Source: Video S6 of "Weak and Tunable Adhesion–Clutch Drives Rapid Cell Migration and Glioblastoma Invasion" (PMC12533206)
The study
The authors ask how fast-moving mouse bone marrow-derived dendritic cells pass force to their surroundings. They study actin, shootin1b (a splice variant of a neuronal protein that links actin to adhesion molecules) and the cell adhesion molecule L1, which can bind laminin.

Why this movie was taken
To compare the three proteins at the leading edge on two coatings, poly-D-lysine (PDL, nonspecific adhesion) alone or PDL plus laminin. Living cells lie under agarose with 200 ng/mL CCL19, a chemoattractant. Columns, left to right: HaloTag-actin, HaloTag-shootin1b, L1-HaloTag, each in a different cell. The tags are labelled with TMR dye so that molecules appear as white speckles (TIRF microscopy, grey scale). The lower row is the wider view; the upper row appears to enlarge the area boxed in yellow dashes. The movie changes to other cells part-way, probably from one coating to the other; which comes first is unsure. Images were taken every 2 s; no clock or scale bar is visible in the frames seen.

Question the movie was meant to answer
How do speckles of each protein behave at the leading edge, and does the coating make a difference?

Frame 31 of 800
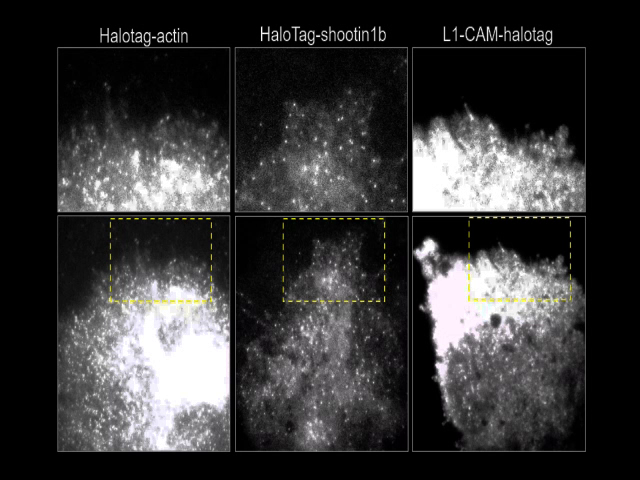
These dendritic cells crawl in the thin gap between agarose and glass coated, as the opening title states, with PDL plus laminin, where CCL19, acting through its receptor CCR7, stimulates migration. In such cells, actin polymerizes at the leading edge and pushes the membrane forward, while the network is driven rearward as retrograde flow. Flow moves the cell only if it is coupled to the substrate. The proposed clutch is shootin1b, which binds the flowing actin inside the cell and L1 in the membrane, while L1 can hold laminin outside. Speckles make this testable: a firm grip should hold L1 nearly still and slow the actin, whereas a slipping clutch should let L1 be dragged rearward.

At this moment all three cells have a broad, flat front close to the glass. Actin forms a dense speckled network that thins toward a ragged margin. Shootin1b appears as sparse, separate puncta reaching the tip of a blunt protrusion, so it is present where a clutch would have to act. L1 fills a ruffled, lobed edge bearing one fine spike, as expected for a membrane protein; its very bright front and flank may reflect more L1, folded membrane or closer contact with the glass. One frame cannot reveal flow or grip, and because the proteins are in different cells, it cannot show that they are linked.

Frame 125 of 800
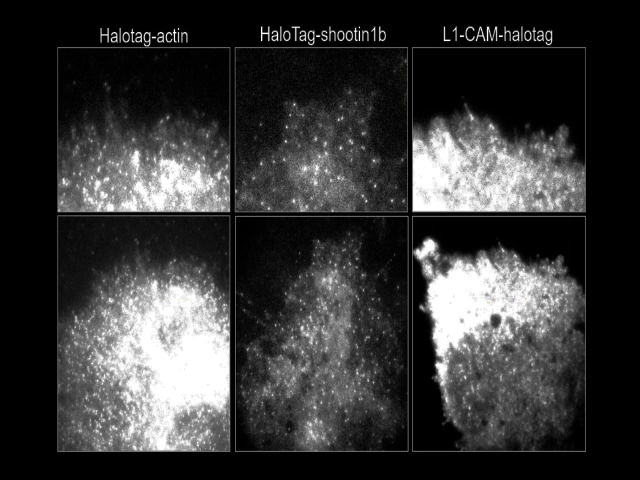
The cells show no biological change over this interval: every actin and shootin1b speckle I can match, the outline of each leading edge and the fine L1-bearing spike keep the same positions. That is not evidence of a firm clutch. Even if L1 were anchored to the substrate, a living front should still show actin subunits turning over, speckles appearing and vanishing, and the membrane fluctuating, all within tens of seconds to minutes. All three separate cells standing still together is best explained by a single image being held at the start of the movie, so these frames probably do not represent elapsed time at 2 s each. The slightly less saturated L1 signal near the front in the enlarged view comes without any change in the edge and should not be read as L1 leaving the membrane.

Retrograde flow, L1 slippage and the effect of the coating therefore all remain untested so far.

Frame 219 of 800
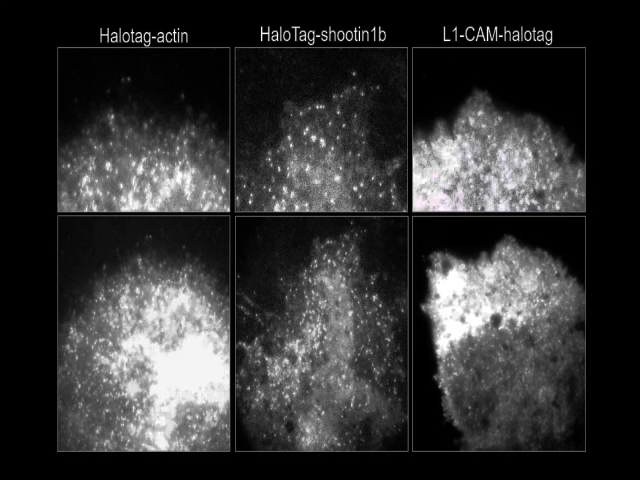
Retrograde flow is now visible in all three fronts: soon after frame 125 the held image ends, and speckles begin to move toward the cell body. Each new image fills about two frames of the file, so at 2 s per image this interval covers roughly a minute and a half. Shootin1b puncta appear at the protrusion's tip and edge, glide rearward for several images and vanish, while others replace them, as expected if shootin1b binds a network that is built at the edge and carried back. In the L1 cell most trackable puncta also move rearward, fastest just behind the edge. Laminin therefore does not hold most of this L1 still, although it could grip briefly. Actin speckles move least: those near the margin drift slowly back, while many farther in hardly shift. Slow actin would fit a coupled network, but these are different cells.

In the L1 cell, the fine spike disappears into a broad lobe that extends forward and the neighbouring notch fills, so assembly there probably exceeds the rearward flow. At the front corner, the L1-rich projection shrinks into a smoother margin around a dark gap. The dark spot behind the front, perhaps membrane lifted off the glass, stays put, so the whole cell has not travelled. L1 and actin dim broadly, probably largely through bleaching.

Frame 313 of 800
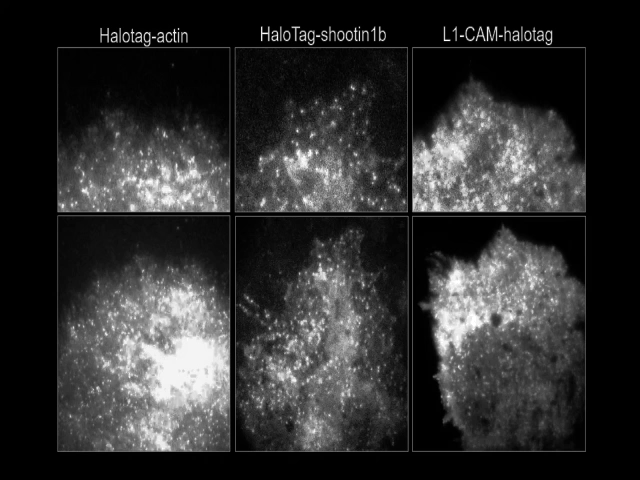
The L1 cell pushes out one part of its front while another withdraws, even as L1 puncta inside the advancing part keep streaming rearward. The central lobe lengthens into a pointed protrusion, holds that reach for a while, then pulls back slightly, leaving a fine spike at its tip as its flanks broaden. Actin assembly probably outpaces rearward flow there at first, then the balance reverses. At the front corner, the dark gap opens into a fringe of thin L1-bearing strands, perhaps retraction fibres left where membrane stayed attached as the sheet between them withdrew. The dark spot behind the front still stays put, so the cell body has not moved along.

The actin and shootin1b cells keep nearly the same outlines while their speckles flow back at about the same pace as before, so assembly at the edge probably balances the flow. Shootin1b puncta continue to reach the protrusion's tip and to leave it rearward, and a brighter group now lies near its base, which could be clustering or chance overlap. As the L1 haze fades, probably by bleaching, separate puncta stand out better. Most of those that can be followed move rearward and few stay still, so slip is common on laminin; pauses much shorter than their brief visible lifetimes could still be missed.

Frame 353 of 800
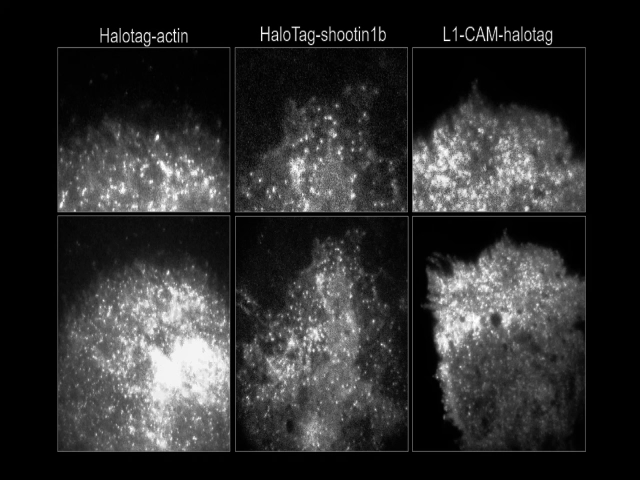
In the L1 cell, the protrusion now gives ground: its pointed lobe flattens into a low, rounded front, and a slender spike emerges from the midpoint and stays as the membrane around it sits farther back. L1 puncta near the front still move rearward, so flow outpacing polymerization is a plausible cause. The spike may be a bundle of actin or a membrane tether left stuck to the glass. The strands at the front corner and the dark spot behind the front remain, so this is local edge cycling rather than travel.

The shootin1b group at the protrusion's base brightens, scatters and gathers again several times at nearly the same place, ending loose and dim, while single puncta nearer the tip keep flowing back. Its repeated return makes chance overlap less likely than I suggested; it may mark a place where shootin1b gathers or moves in and out of the evanescent field. In the actin cell, an elongated bright patch keeps nearly the same place and smaller speckles around it creep rearward only slowly. This network is thus moving little on laminin, as coupling would predict, although a patch held in place by continual replacement of its subunits would look the same. By about frame 345 all three cells stop together, another held image.

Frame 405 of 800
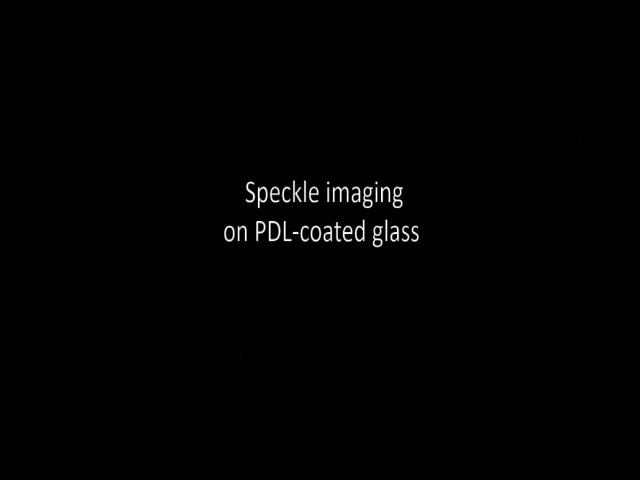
The cells show no further biology here: every actin and shootin1b speckle I can match, along with the L1 spike and strands, stays put until the picture gives way to a title. As at the start, three separate living fronts freezing together points to a held image, not to proteins gripping the glass.

The title announces PDL-coated glass, so the laminin part is over and the next cells should be on PDL alone. The edge cycling and rearward flow already described took place with L1's ligand available.

On PDL, positive charge can still hold the cell surface nonspecifically, but L1 loses the added laminin. If laminin is what anchors the clutch, L1 should slip rearward more often and actin should flow faster; in growth cones on laminin, blocking shootin1a's coupling does speed actin flow (PMC6080949). Similar motion on both coatings would argue against this, unless L1 finds other ligands. Because many L1 puncta already slipped on laminin, the difference to look for is one of degree. No cell on PDL is visible yet, so the comparison remains untested.

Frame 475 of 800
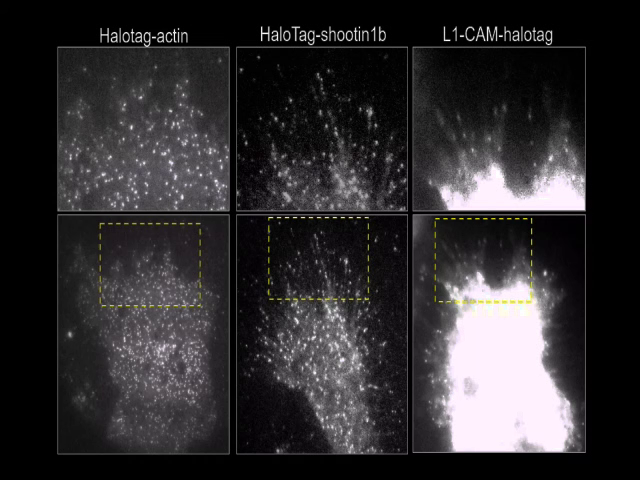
Three new dendritic cells, now on PDL alone, still hold thin fronts against the glass, so added laminin is not needed for a front to form or for shootin1b to reach it. PDL's charge probably supplies enough nonspecific adhesion, with the agarose pressing the cell down.

Actin speckles extend into several pointed projections, as expected where filaments push or bundle beneath the membrane. Shootin1b puncta reach the farthest tip, some in rows that run back toward the cell body, perhaps along actin bundles. A few spots lie well outside this cell, so not every isolated spot is shootin1b at work. L1 saturates over the body, but a fainter, streaked fringe with separate puncta extends ahead of it, probably the thin lamellipodium where slip could be measured. The saturation may reflect expression or display settings, so it does not show that PDL recruits more L1.

The clutch parts are thus in place without added laminin; whether they grip or slip needs motion, which this first view cannot show.

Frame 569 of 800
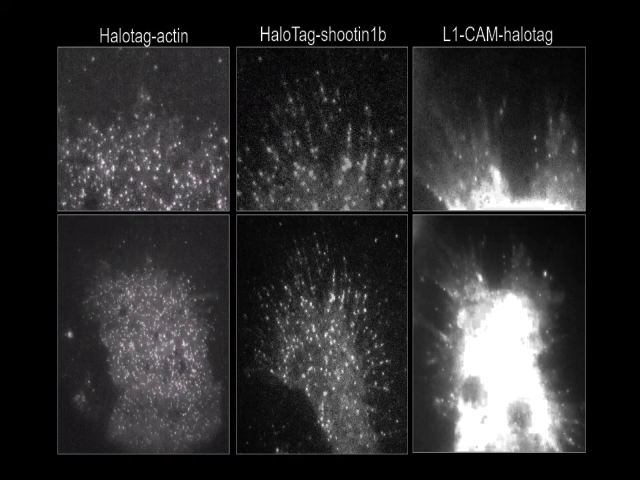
Without added laminin, the actin network streams rearward quickly and the actin cell fails to hold its front: after an initial held image that lasts to about frame 545, its pointed projections withdraw, leaving a blunter margin with one small speckled tip. Actin speckles now travel toward the cell body several times faster than in the laminin cell, as a poorly coupled network would. Rearward flow probably exceeds assembly at the withdrawing projections. With no scale bar and different cells, the difference is suggestive rather than a calibrated coating effect, and the L1 cell's lobe also retracted on laminin.

The shootin1b cell keeps its fan-shaped front. Its puncta form clearer rows pointing toward the cell body and move rearward along them, about twice as fast as shootin1b on laminin. This fits shootin1b riding on flowing actin bundles. Spots beyond the tip stay fixed, so they are probably material on the glass.

The L1 cell keeps two fringes on either side of a notch, and they still reach about as far forward. Small L1 puncta in these fringes also move rearward, so L1 slips here. Its saturated area shrinks mainly through fading, probably bleaching, which uncovers streaks and puncta and sharpens dark patches in the body.

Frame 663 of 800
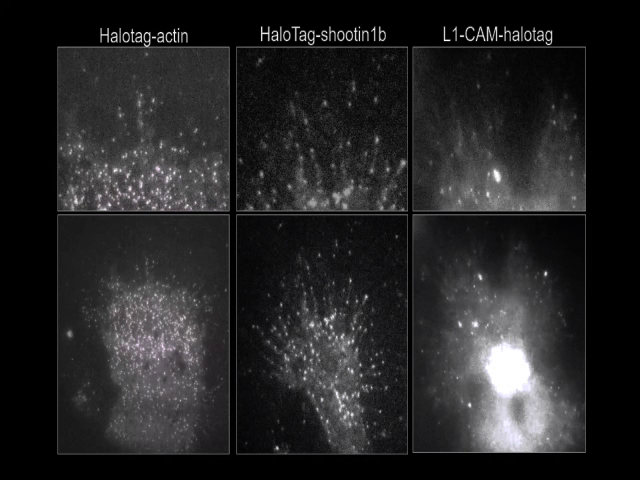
Without added laminin, rearward flow continues in all three fronts, and both the actin and the shootin1b cell lose ground. In the actin cell nearly every trackable speckle moves toward the cell body, faster near the edge than in the dense network behind it. That network withdraws from the front and its flanks draw in; a corner flare and slim projections appear briefly, each giving way as its speckles are carried back, and one thin speckled spike now stands ahead of the margin. Assembly therefore continues locally, but contraction or rearward flow probably outpaces it.

The shootin1b cell shows crisp rows whose puncta travel inward along nearly straight, converging paths. Its fan then thins and its densest puncta lie farther back, leaving scattered spots ahead. This fits shootin1b moving with a flowing network, though bleaching also thins the spots.

In the L1 cell, saturation shrinks to a round core, probably by bleaching, perhaps exposing an internal pool or thick body. The fringes fade but keep their notch. Small L1 puncta in the fringes stream rearward, as expected where the membrane end of the clutch slips. Several large L1 spots hold their places throughout; they may be aggregates or membrane stuck to PDL, so they do not show clutch grip.

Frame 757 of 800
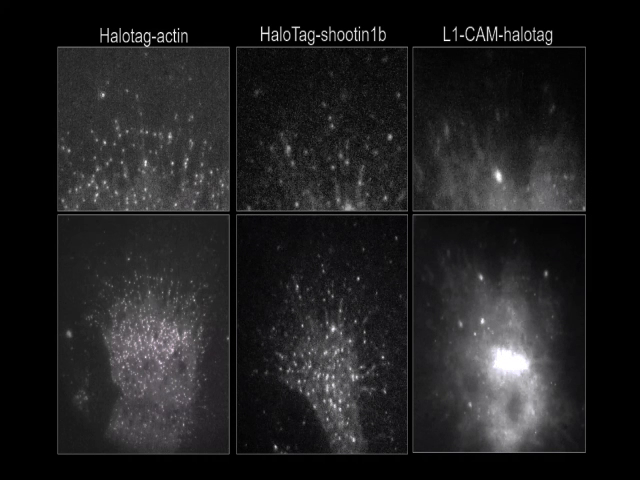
Without added laminin, the actin cell keeps a thin fringe while its dense network moves back. The single spike is lost, and sparse speckles spread across the front, many in short rows pointing toward the cell body, about as far out as the old margin. These fringe speckles flow rearward even faster than in the previous interval and new ones keep appearing ahead, so polymerization still supplies the front. The fringe therefore persists by turnover, while the widening gap to the dense zone probably reflects contraction or loss of filaments behind it, although bleaching also lowers speckle number.

In the shootin1b cell, rows of puncta persist while the fan thins and the densest puncta shift farther back. Single puncta still move inward along the rows at an unchanged pace, consistent with shootin1b riding on actin flow.

The L1 core shrinks and flattens, probably through more bleaching, while the notched fringes fluctuate. The few small L1 puncta still bright enough to follow mostly move rearward, so slip continues. Most large L1 spots stay put, but one creeps sideways and slightly forward past fixed neighbours. It may be a vesicle or loose aggregate, and its direction does not fit rearward slip.

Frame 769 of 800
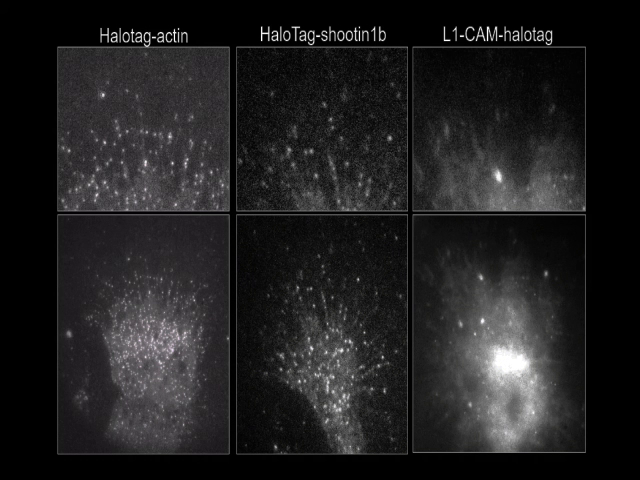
Only the shootin1b cell shows real change, in one step at the start of the interval. Its compact bright group at the base of the front disperses, a thin shootin1b streak pointing toward the cell body appears ahead of it, and puncta line up in rows fanning out along one flank, while the cell's outline stays the same. Shootin1b has probably redistributed along the same rows that carried it inward before, by exchange or by riding their flow; one step cannot separate these. A few puncta at and beyond the tip keep their places, which more likely means material stuck to PDL than grip, since puncta within the fan have been moving.

After that, the shootin1b speckles freeze, while every matched actin and L1 speckle is fixed throughout, so these are held last images rather than anchored proteins. The actin signal does not fall and the slight softening of the L1 core comes without movement, so neither shows loss of protein. These last views add nothing on L1 slip; the evidence for it is the rearward flow already seen.

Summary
Dendritic cells push their front forward by polymerizing actin while the network flows rearward. In the proposed clutch, shootin1b couples this flow to L1, and L1 grips laminin. The opening title places the first cells on PDL plus laminin. They are a held image until about frame 127 and again from about 345; between these, one new image fills about two frames, so each moving part lasts roughly 200 s at 2 s per image.

On laminin, actin speckles drifted back slowly, shootin1b puncta moved rearward from the protrusion's tip, and most L1 puncta also moved rearward. The L1 cell's front extended a pointed protrusion that began to pull back by 313 and flattened by 353, without the cell body travelling.

A title at frame 405 announced PDL. On PDL, after a held image to about 545, all three proteins streamed rearward. The actin cell's projections withdrew by 569 and its dense network moved back by 663, while a sparse, fast-flowing fringe remained at 757. Shootin1b puncta moved inward along rows, and small L1 puncta flowed rearward between large, stationary L1 spots. The final frames, from about 759, are again held images.

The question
Largely yes, for these cells. At the leading edge, speckles of all three proteins move toward the cell body on both coatings. In the enlarged views, actin flow near the edge was roughly three to seven times faster on PDL than on laminin, and shootin1b flow about twice as fast. For L1 the difference was smaller and less certain, from nearly none to about twofold depending on the region and method. Faster actin and shootin1b without laminin fit a clutch that slips more.

The movie does not show a firm L1 grip on laminin: most L1 puncta there also moved rearward, so any grip is partial or brief. Speeds have no scale bar, and each condition shows one cell per protein, so cell-to-cell differences could contribute. Because the proteins are in different cells, their linkage is inferred, not seen.

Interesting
1. On PDL, shootin1b puncta travel inward along rows pointing toward the cell body, and actin speckles later form similar rows (557–757). Shootin1b may favour actin bundles over branched network. The rows and the motion are clear, the cause is uncertain. Test: image both proteins with a bundle marker such as fascin in one cell, then inhibit bundling or Arp2/3.

2. On PDL, actin flows faster in the outer fringe than in the dense network behind it, which withdraws (569–757). Other cells have a fast-flowing lamellipodium and a slower lamellum (PMC2535565), and this may be the same arrangement. I am fairly sure of the speed difference, less so of why the dense zone retreats, since bleaching thins speckles. Test: inhibit myosin II or formins while tracking speckles alongside a membrane marker.

3. L1 behaves as a mixture: small puncta flow rearward on both coatings, while several large spots on PDL stay put and one creeps sideways (663–757). The large spots could be stuck membrane, aggregates or vesicles, or L1 bound to another ligand. I am fairly sure of the motion, unsure what the large spots are. Test: label surface and endosomal L1 separately, check cell-free glass, and compare laminin-binding-deficient L1 on laminin at higher frame rate to catch brief grips.

